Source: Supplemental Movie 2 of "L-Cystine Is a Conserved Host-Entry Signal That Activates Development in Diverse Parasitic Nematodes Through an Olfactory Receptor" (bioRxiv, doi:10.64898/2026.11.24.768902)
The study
The authors look for host signals, and the receptors for them, that affect the dormant infective larvae of the human parasite Strongyloides stercoralis. One candidate receptor is Ss-OR1, a putative class A olfactory GPCR. They express it in cultured Spodoptera frugiperda (insect) Sf9 cells and test it with the amino acid cystine.

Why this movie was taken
It belongs to the set of calcium assays on Sf9 cells (Movies 1-3). Cells were infected with baculovirus for 24 h and loaded with the calcium dye Fluo-4 AM (green, brighter when cytosolic calcium rises). The file does not state the condition; it is most likely Ss-OR1 cells given 200 µM L-cystine, but other conditions in the assay were D-cystine, vehicle, and control cells expressing human cytochrome P450 oxidoreductase. Single panel, spinning-disk confocal, one image per second for 3 min; treatment was added 10-12 s after imaging began. Played at 6 frames/s. No scale is given.

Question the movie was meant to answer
Does cytosolic calcium change in these cells after the treatment is added, and if so when, in which cells and for how long?

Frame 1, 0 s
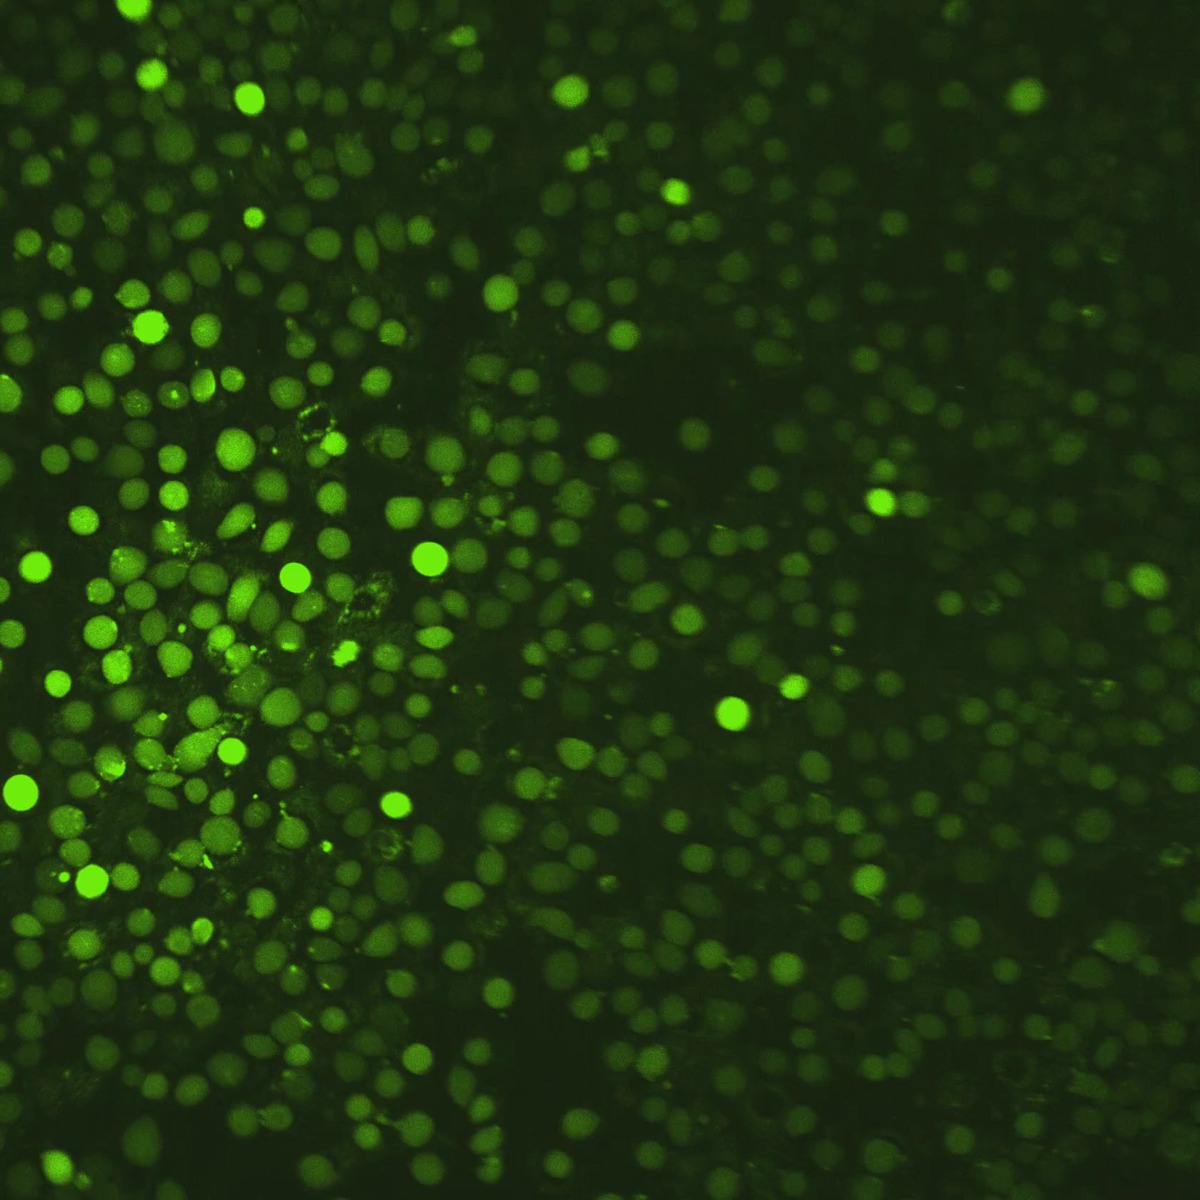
These Sf9 cells, an insect ovarian line, are at rest before any treatment, holding cytosolic calcium low; in such cells this is normally around 100 nM, kept there by pumps that push calcium out or into the endoplasmic reticulum. Baculovirus has had 24 h to drive expression of a foreign protein, probably Ss-OR1. If that receptor reaches the membrane and binds cystine, it could couple to the insect cell's own G proteins. In the usual Gq route, phospholipase C makes IP3, IP3 opens reticulum calcium channels, and entry across the plasma membrane may prolong the rise. Esterases trap Fluo-4 inside cells, where it would report that rise within seconds.

Most cells show weak, even Fluo-4 signal throughout rounded or oval bodies, as expected for intact, loaded cells at rest. A scattered few are already intensely bright, so their signal cannot be a response; they probably have failing calcium control from infection or damage, or took up more dye. A few ragged, speckled cells look like debris or dye held in organelles. Fluo-4 is not ratiometric, and the signal falls off across the field, probably from uneven illumination or focus, so each cell must be judged against its own baseline.

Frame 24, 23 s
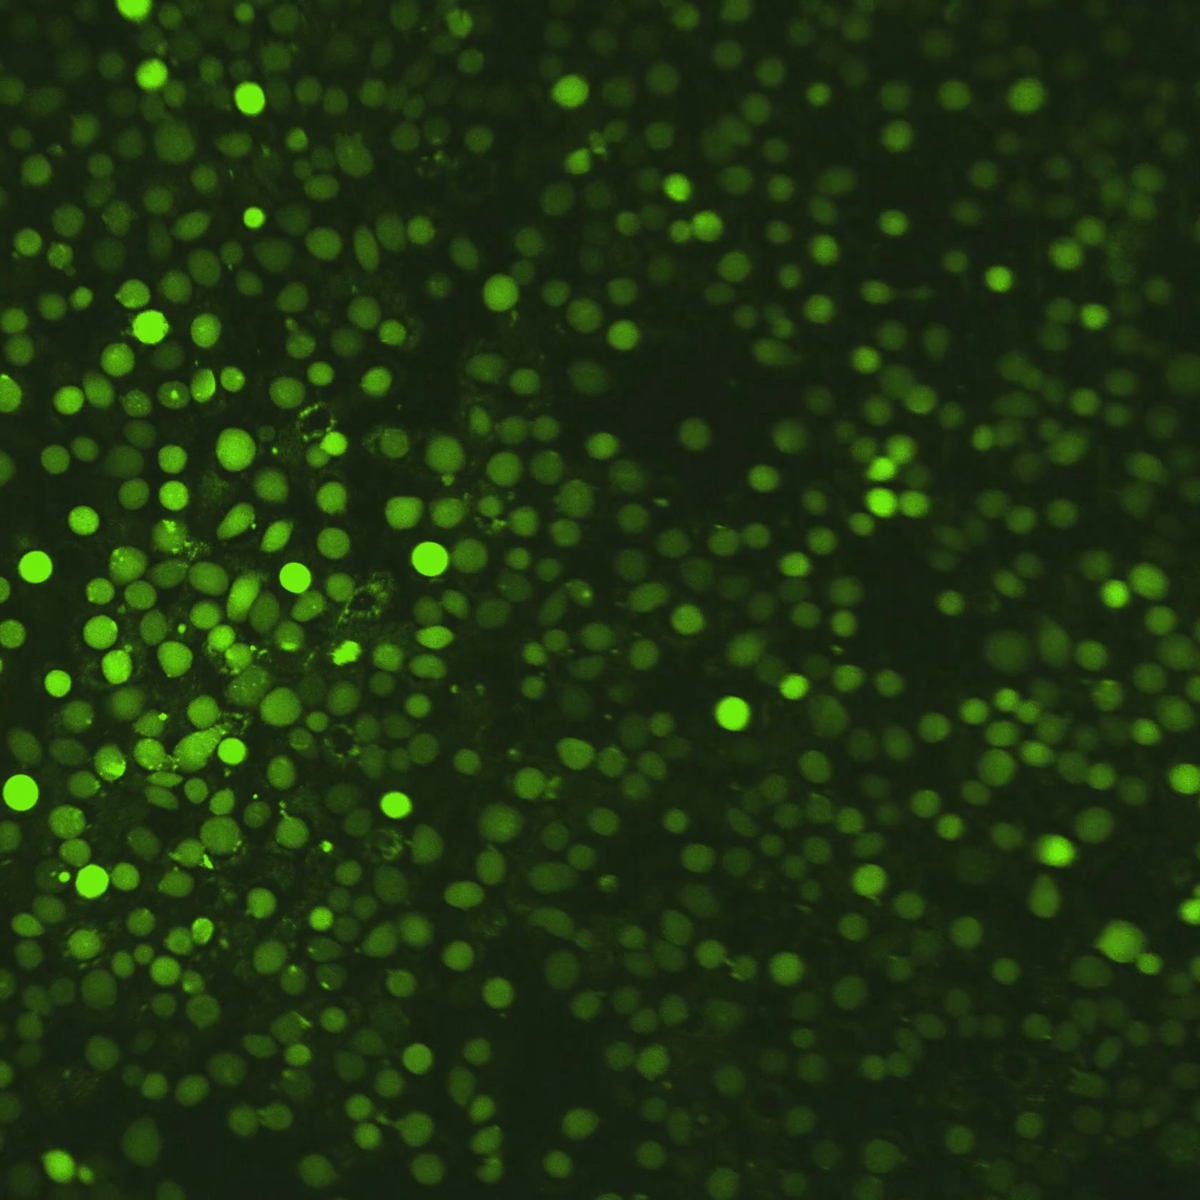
Cytosolic calcium is now rising in many cells on one side of the field, the side that was dimmer at rest. From 14 to 20 s, cells and cell-free gaps dim slightly together, so this is probably the added solution disturbing the medium or light path rather than falling calcium. The first cells then brighten at 21 s, about 10 s after treatment, and by 23 s roughly a quarter of the culture has started. The same cells brighten in place, so this is a change in Fluo-4 signal rather than cells drifting in. The opposite half and the lowest part of the field remain near baseline, so the response is regional, probably because the added solution arrives from that side and has not yet spread across.

Within the responding region, some cells flare while close neighbours rise only modestly, perhaps reflecting uneven receptor expression after infection. A fast rise filling whole cells fits IP3-driven store release, but calcium entry would look similar. Fluid shear can release ATP from cultured cells (PMC5610203) and could also act regionally. Yet in two companion recordings, whose conditions are not stated, a small mechanical jolt around the time of addition is followed by no such rise, so handling alone is an unlikely cause. The cells brightest from the start barely change, but they are close to image saturation, so they cannot be scored.

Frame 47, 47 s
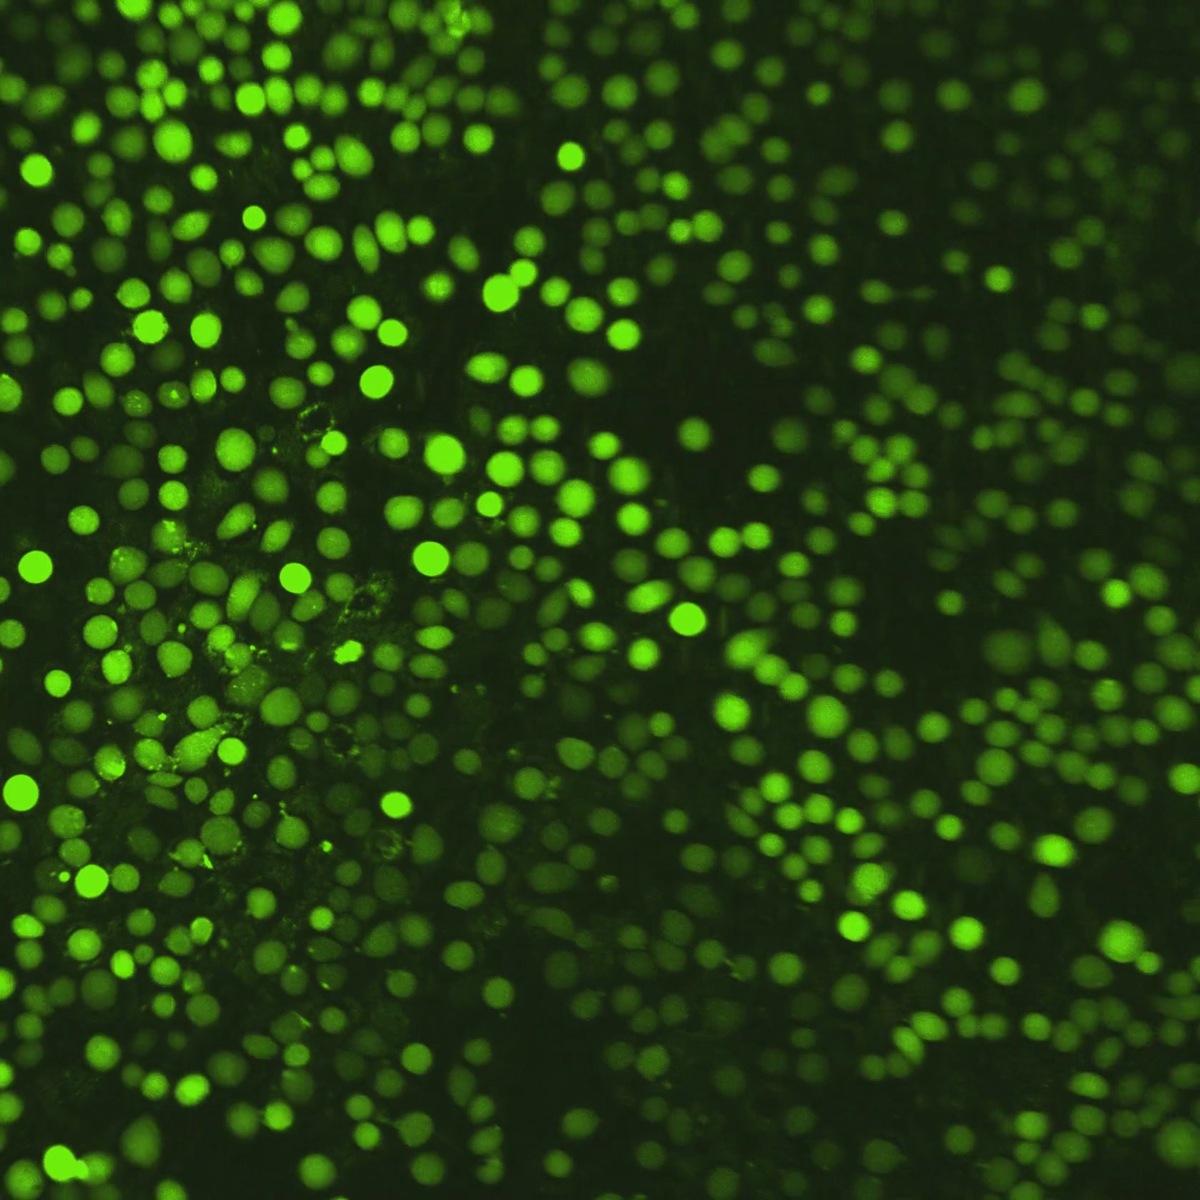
The calcium rise is now spreading across the culture, recruiting cells that were quiet at 23 s. Cells nearest the first responders brighten by 27-31 s and those farther across the upper field by 34-45 s, a pace of roughly 1.5 cell diameters per second. By 47 s, cells near the opposite lower edge are brightening too, leaving a quiet central-lower region closing in from several sides. The front crosses cell-free gaps yet has stopped along one side of that quiet region, where cells that rose at 26-38 s still lie within three cell diameters of cells at baseline. A messenger such as ATP passed between cells should have crossed that short distance, so moving and mixing of the added solution is the better explanation.

Most of each cell's first step takes about 1-3 s in the earliest responders and 3-7 s in later ones. Most then stay high for at least 10-15 s, suggesting store release prolonged by calcium entry. About one in eight early responders has already lost a fifth or more of its rise, probably as pumps clear calcium or signalling desensitises. Some cells inside the front barely respond, consistent with uneven receptor expression, but whether the trigger is cystine acting on Ss-OR1 still depends on the controls.

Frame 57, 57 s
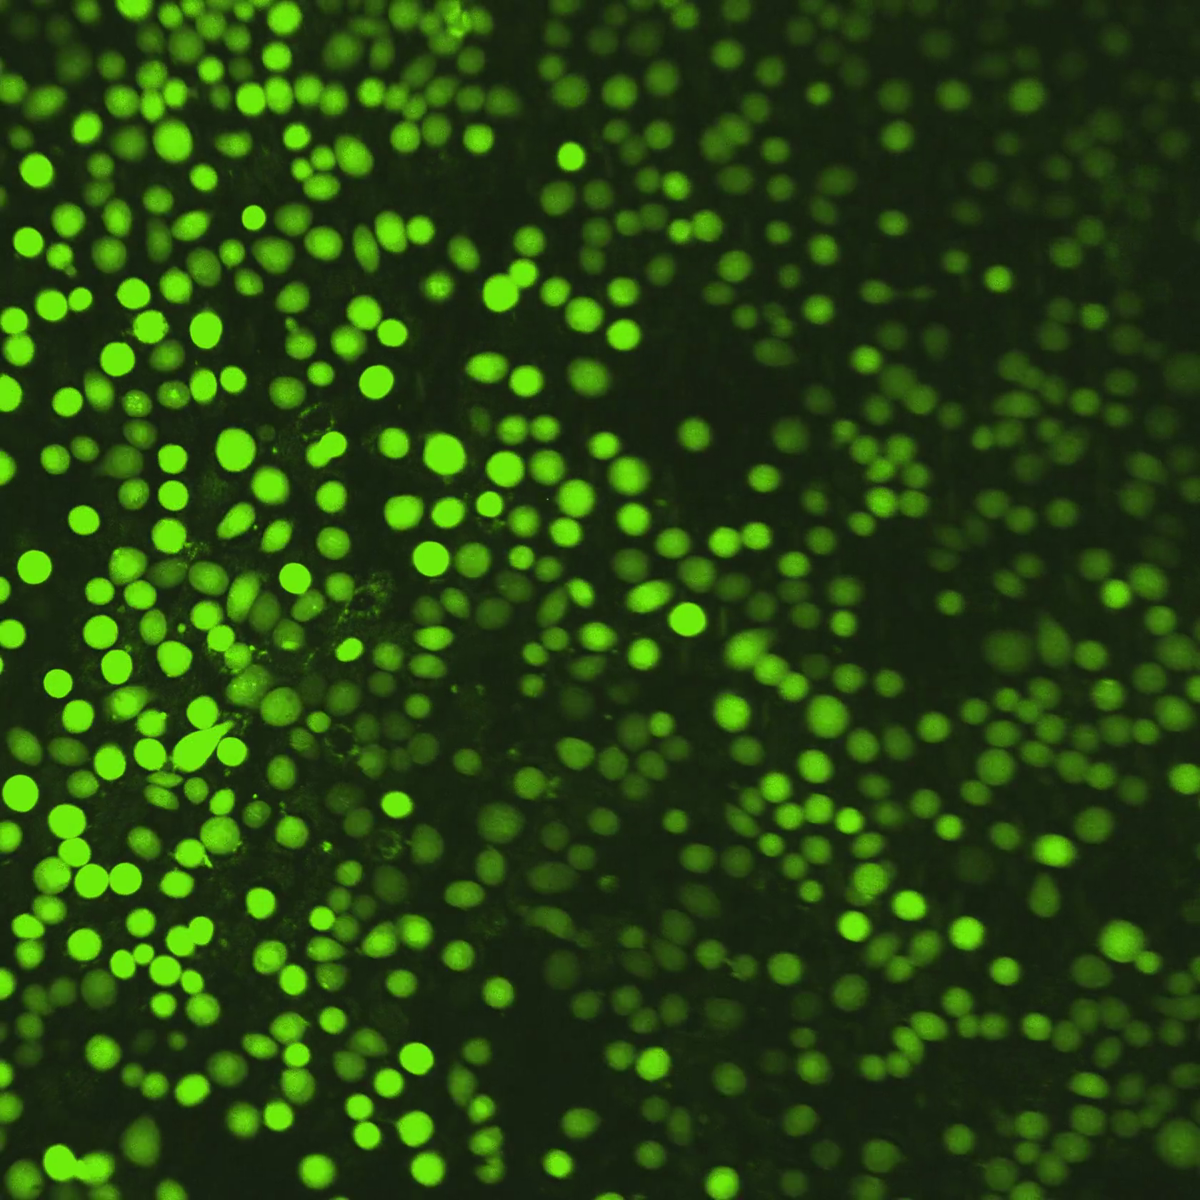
The calcium rise is now recruiting the cells on the side opposite the first responders, some 37-45 s after addition. A cluster there starts by 49 s, followed by neighbours above and below it through 57 s. Most of the first rise in a single cell takes about 3-6 s, much less than the spread in starting times, so the slow step is probably the stimulus reaching them, not the internal calcium machinery. These late cells respond strongly, which also argues for delayed arrival over weak sensitivity, although many now saturate the Fluo-4 image and their peaks cannot be compared.

The earliest responders change little over these 10 s, and upper-field cells edge slightly higher, so calcium entry or continued release is probably matching or exceeding the pumps. The central-lower cells remain mostly quiet, with some lighting up at their lower border. Some dim cells sit among full responders, again suggesting cell-to-cell differences in receptor or signalling. One elongated, speckled cell now fills uniformly with signal, so not all speckled bodies are debris.

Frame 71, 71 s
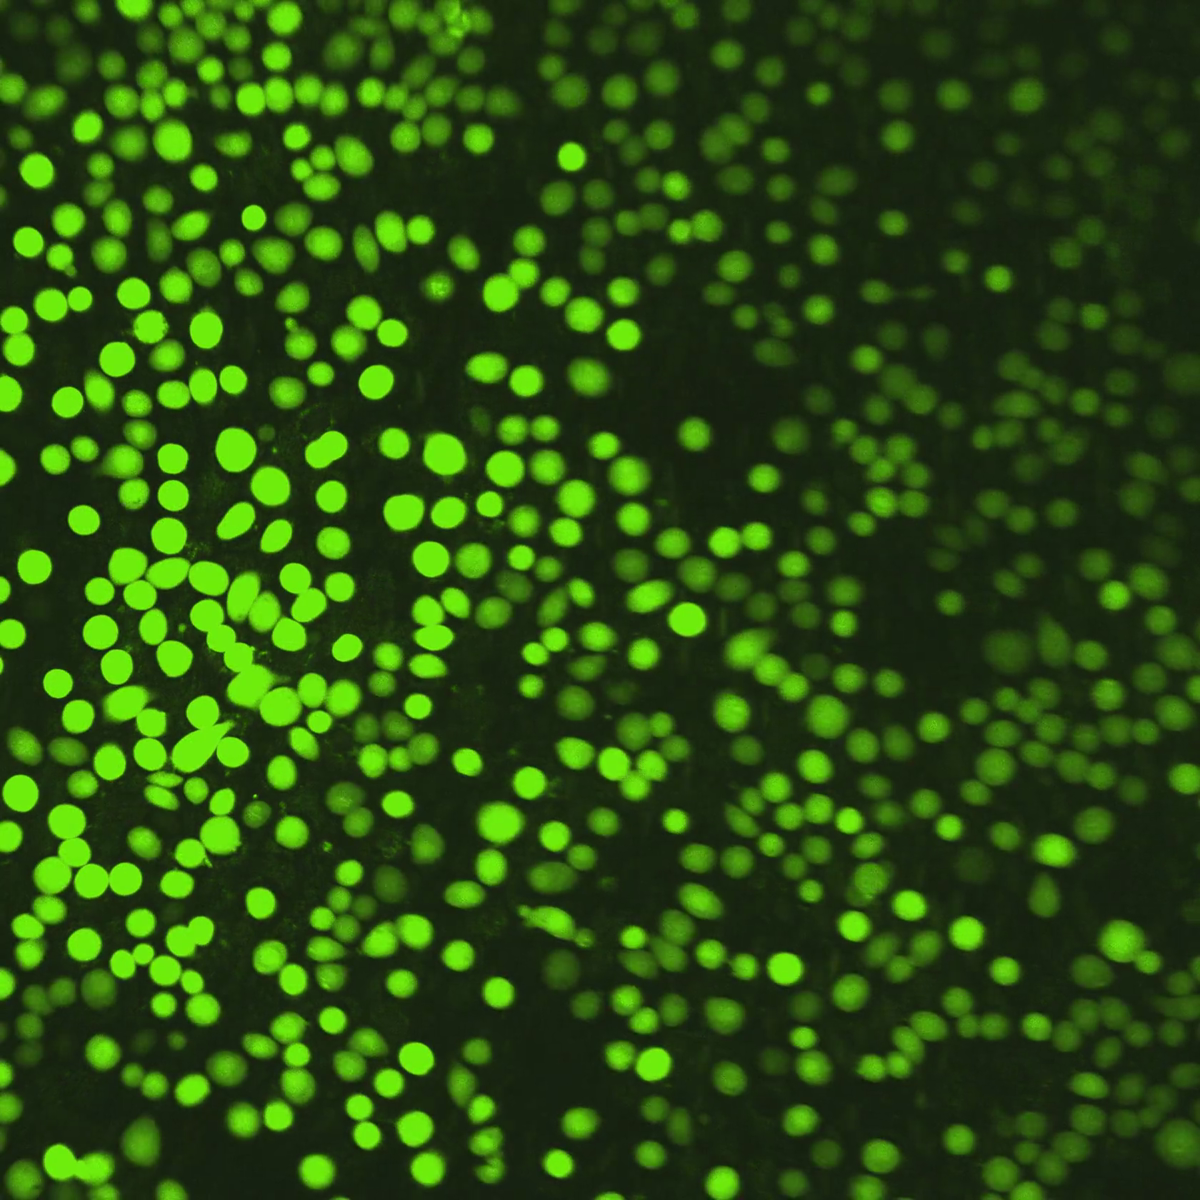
The last unresponsive cells, in the central-lower pocket, now raise their cytosolic calcium; the final ones start by about 60 s, so the wave has crossed the culture roughly 50 s after addition. Recruitment closes inward: cells at the pocket's upper edge flare by 59-62 s, cells across from them by 62 s, and most interior cells by 64-66 s. The cells that waited longest still rise within a few seconds. Some had waited about 30 s beside responding cells only a few diameters away, which points to delayed arrival of the solution rather than a messenger relayed between cells.

A few pocket cells have less than doubled their signal although neighbours have fired all around them. They may lack receptor, signalling capacity or working dye, or may simply be slower. Several speckled cells fill evenly with Fluo-4 signal, so they were living cells whose cytosolic calcium now masks organelle-held dye.

Ragged, ring-shaped bodies and scattered specks between the cells do the opposite: they lose signal in place over several seconds, soon after neighbours flare. Because these are probably dead remnants, the arriving solution seems to act on, or wash dye from, material that cannot signal through a receptor.

Across the upper field, cells have stayed elevated for about 30 s, longer than a brief store release alone would usually give, so calcium entry probably sustains them.

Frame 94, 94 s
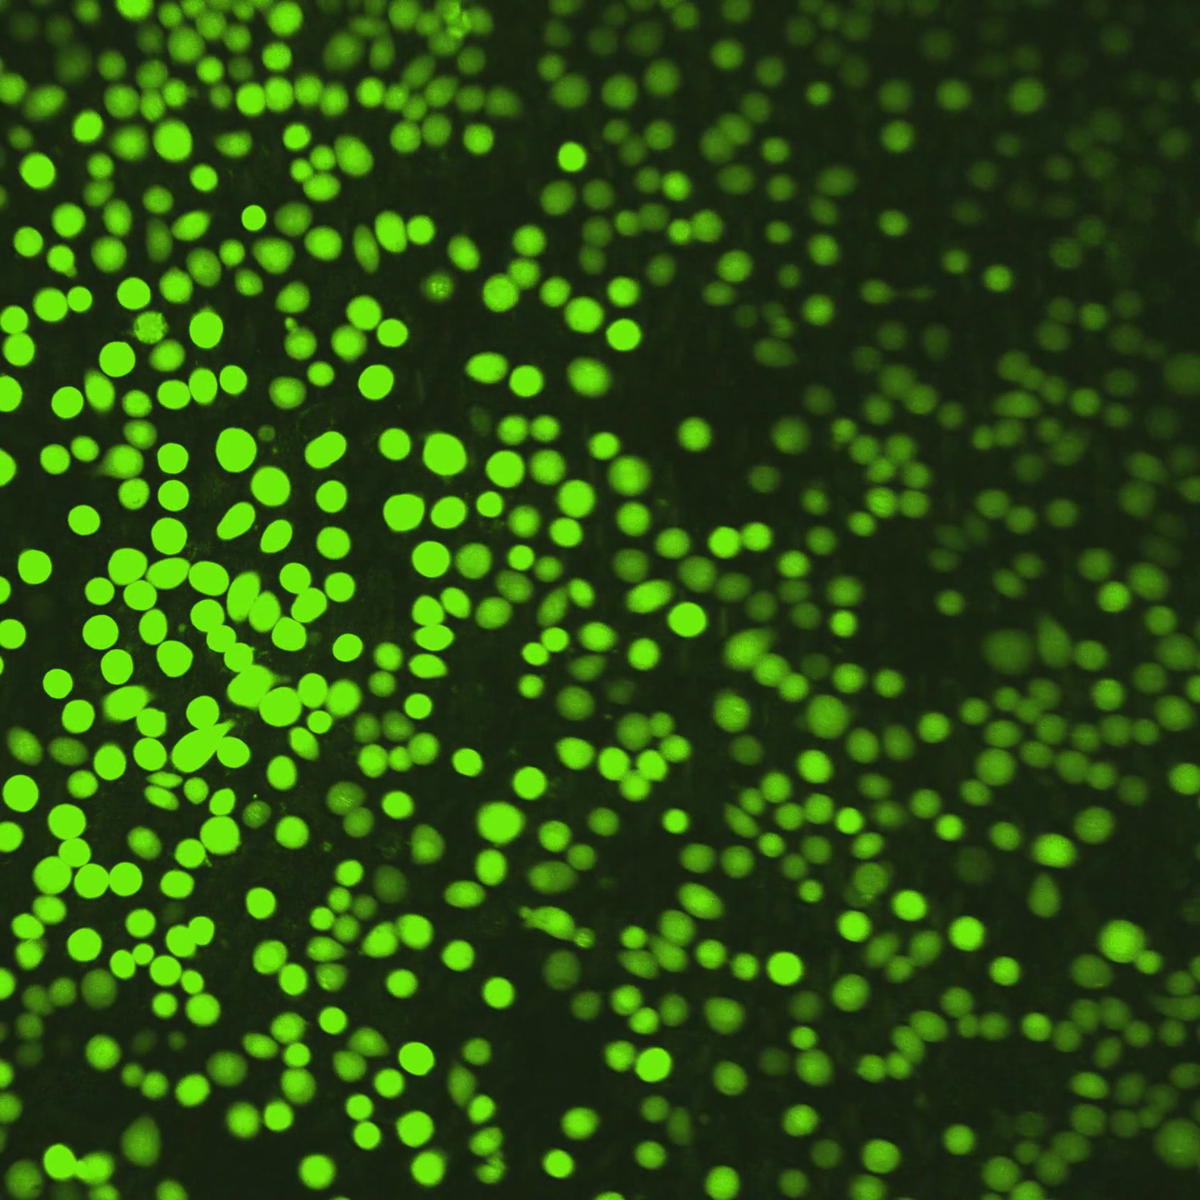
The culture is now holding calcium high and still creeping upward, with no second wave and no visible oscillations. In unsaturated cells, early responders gain about 7% and last-pocket cells about 13% over these 23 s, and a few of the weak pocket cells begin to catch up. Many in the last pocket have stayed bright for about 30 s, and others across the upper field for about 50 s. That supports continued calcium entry at least matching the pumps. A non-receptor effect, such as leaky membranes, could also produce such a slow climb, so the controls still matter.

A few cells drop out individually. One near the middle holds bright until about 83 s, then loses most of its signal over roughly 10 s while its neighbours stay bright; two more on the early-responding side do the same from about 67 and 80 s. All three stay smooth and end near their own resting level. Such scattered falls argue against bleaching. These cells are probably clearing calcium as entry closes, though leaking dye would look similar. On the late-responding side, a cell that was intensely bright from the start begins to turn speckled after 90 s, as expected if cytosolic signal is lost and organelle-held dye is unmasked.

